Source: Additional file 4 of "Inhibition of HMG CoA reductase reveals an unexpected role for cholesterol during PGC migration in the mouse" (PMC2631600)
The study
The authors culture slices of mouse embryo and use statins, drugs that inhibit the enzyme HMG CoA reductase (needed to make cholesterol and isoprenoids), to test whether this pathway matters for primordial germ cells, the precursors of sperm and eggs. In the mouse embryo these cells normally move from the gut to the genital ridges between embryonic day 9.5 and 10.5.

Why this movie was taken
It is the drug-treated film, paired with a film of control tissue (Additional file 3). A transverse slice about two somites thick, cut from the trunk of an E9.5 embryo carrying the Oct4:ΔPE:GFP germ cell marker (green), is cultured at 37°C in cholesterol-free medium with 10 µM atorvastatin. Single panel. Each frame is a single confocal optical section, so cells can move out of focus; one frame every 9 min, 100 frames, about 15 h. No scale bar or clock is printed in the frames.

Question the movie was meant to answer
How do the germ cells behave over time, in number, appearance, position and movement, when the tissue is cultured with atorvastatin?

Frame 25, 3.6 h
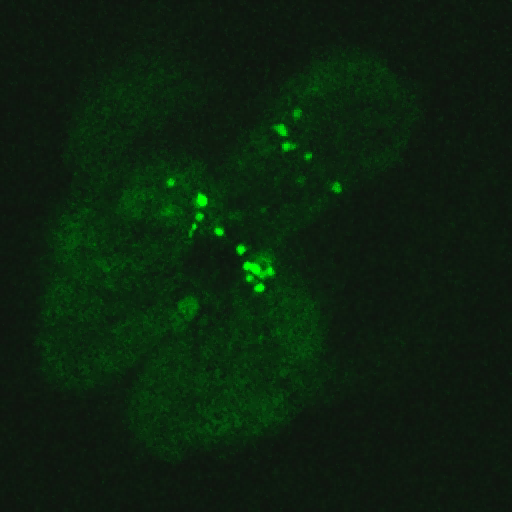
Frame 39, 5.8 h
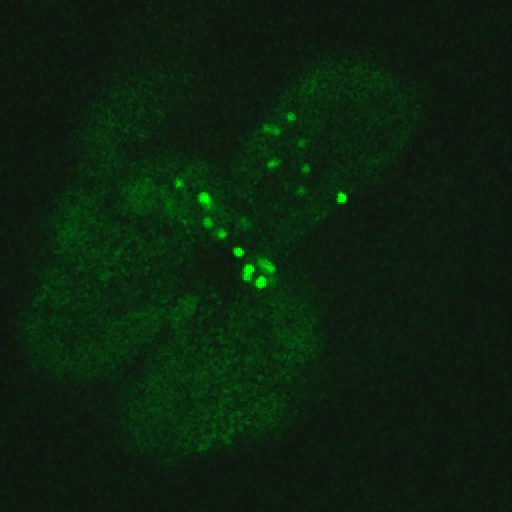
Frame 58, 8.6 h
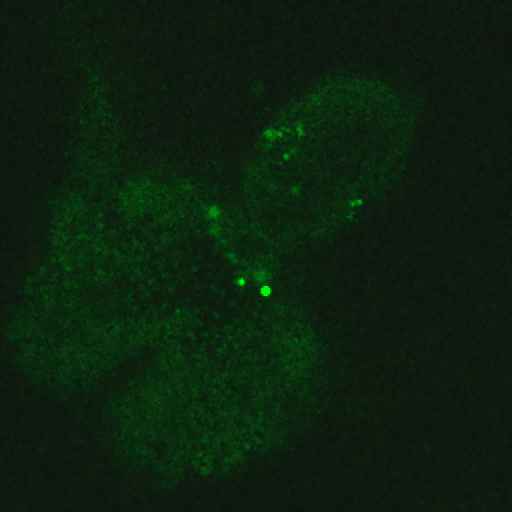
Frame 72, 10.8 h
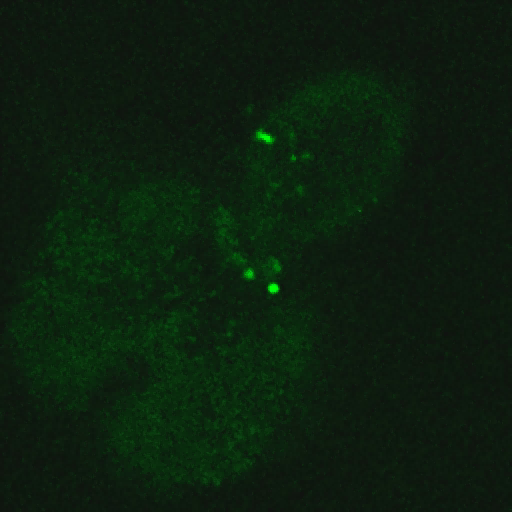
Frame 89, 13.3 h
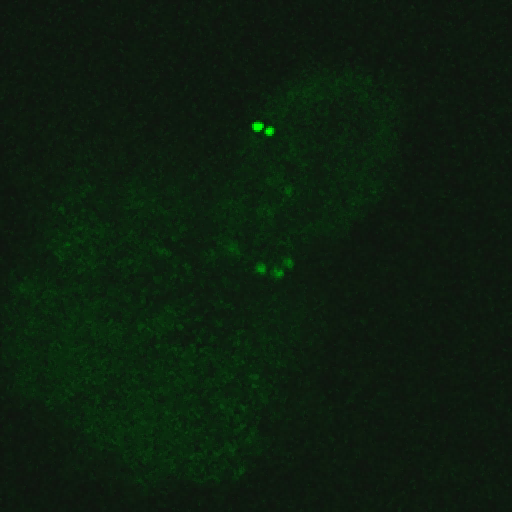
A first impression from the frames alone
Germ cells in three separate places fail within the same few hours after a long bright lag. Seen: cluster, file and gut-lobe cells are mostly bright and whole up to about 5.9-6.4 h. By 8.6 h the lobe holds specks, the file is a dim string and the cluster is one bright cell, one small body and haze. The kymograph shows the thick cluster bands persisting to about 7 h and then breaking up. The groups differ in neighbours and in distance from the midline, so near-simultaneous failure points to a shared clock. Inference: that clock could be depletion of prenylated GTPases or isoprenoids to a threshold, or loss of a slice-wide survival factor. Dimming of the whole slice contributes, but defocus alone does not turn round cells into discrete specks.

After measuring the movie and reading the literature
Germ cells fade together, but focus is suspect
In one drug-treated mouse embryo slice, germ cell glow in three places halves at about 7 hours, but only four cells could be seen breaking up, one of them hours earlier, and some missing cells come back into view, so a joint death on a shared clock is not shown.

What cannot be settled comes first: whether the missing germ cells died at 6-8.5 h or left the optical section. Z-stacks, a death reporter and a second treated film are needed, and none is available.

The joint decline is real as fluorescence. Signal in cluster, file and lobe halves at 7.5, 6.8 and 7.3 h, still at 7.8, 6.9 and 7.5 h after fast brightness swings are removed, and alignment beats random shifts (p=0.007). This counts against my first reading, that the synchrony was mainly frame-to-frame imaging noise.

Death is seen in few cells. Of about 20 germ cell spots at the start, I followed four break-ups. Three fall in the window: two lobe cells at 6.3-6.5 and 7.4-7.8 h and a cluster body that sheds a speck at 8.0-8.3 h but persists. One, on the ridge side, breaks up at 1.5-2.4 h, apparently the cell arrowed in Additional file 2. In the file I saw fading only. So three-place fragmentation in the window is not shown, and the lag is not clean.

Several results point to a changing optical plane. Cluster signal climbs back from 0.34 to 0.62 between frames 60 and 66 as round bright cells reappear. Fast changes in all three groups track tissue without germ cells; removing that term cuts their correlation from 0.55-0.68 to 0.12-0.31. The notochord fades too. In the control, one of two groups halves at 7.8-8.2 h without drug, while its main group ends at 1.37. The flat width of fading cells does not favour defocus, but that measure is weak.

The paper already reports fragmentation and loss, 0.8 cells per hour. Its seven-slice mean is linear, R2 0.96, and control counts dip to about 75% at 7.5-10.5 h and recover. Averaging could hide a burst in one slice.

The clock is untested. In the authors' add-back experiment, isoprenoid or cholesterol alone did not significantly rescue survival; combinations partly did. Statin death by isoprenoid depletion is known in tumour lines; Steel factor loss can kill stranded germ cells.

My commitment, about 65%: a few real break-ups, already in the paper, plus a slow slice-wide change of focus or thickness. A real burst remains possible, about 25%. The first is inferred from returning cells and the control; neither cause is demonstrated.

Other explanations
1. A true burst of death at 6-8 h, any cause (about 25% in total, including 2 and 3). FOR: alignment p=0.007 and three of four break-ups. AGAINST: returning cells; fading control group; linear mean loss in 7 treated slices.

2. Shared clock from isoprenoid or prenylated-GTPase depletion (about 8%). FOR: combined add-back partly rescues survival. AGAINST: GGOH or FOH alone does not do so significantly; early break-up at 1.5-2.4 h. Untested in this film.

3. Loss of a slice-wide survival factor such as Steel factor (about 5%). FOR: midline Steel loss is linked to death of stranded germ cells. AGAINST: that death is local; untested here.

4. Defocus only, no death (about 3%): excluded for the right lobe cell, which visibly shatters; open for the file.

5. Phototoxicity or general slice decline (about 7%). FOR: slice flattens, tissue dims. AGAINST: control main group stays bright.

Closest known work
PMC2631600 (opened; source, nearest): same film; fragmentation and loss already reported; differs in giving slice totals, not regional timing. What is left as new is only the alignment of fluorescence loss at about 7 h in one slice, cause unresolved. PMC3188585 (opened at passages): germ cells outside the Steel factor niche die by apoptosis; no statin, no common timing. PMC5366866 (opened at passages): simvastatin kills tumour lines by GGPP/FPP depletion, tested over 0-96 h; not germ cells, not tissue timing. PMC2607556, PMC3163617, PMC1779395 (search abstracts only): fly hmgcr migration pathway; geranylgeranyl loss and statin death in other cells.

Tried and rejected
Withdrawn: my statement that normalisation separates the half-loss times; it depends on the reference and overcorrects late frames (the lobe "recovers" to 1.03; control main group 3.12). Withdrawn: deaths continuing to 12 h; bodies at frames 80-84 come and go and are not followed break-ups. Cell width as a focus test: uninformative, small fixed window, tracks B and C merge. Spot counts cannot separate fragments from cells, and the file box includes notochord. Control notochord contrast unusable after about frame 66. A common cliff is rejected for the raw cluster curve (SSE 0.55 linear, 0.51 logistic), but not for the file (1.95 against 0.26) or lobe (1.83 against 0.87). Searches for live timing of statin death found no clear match.

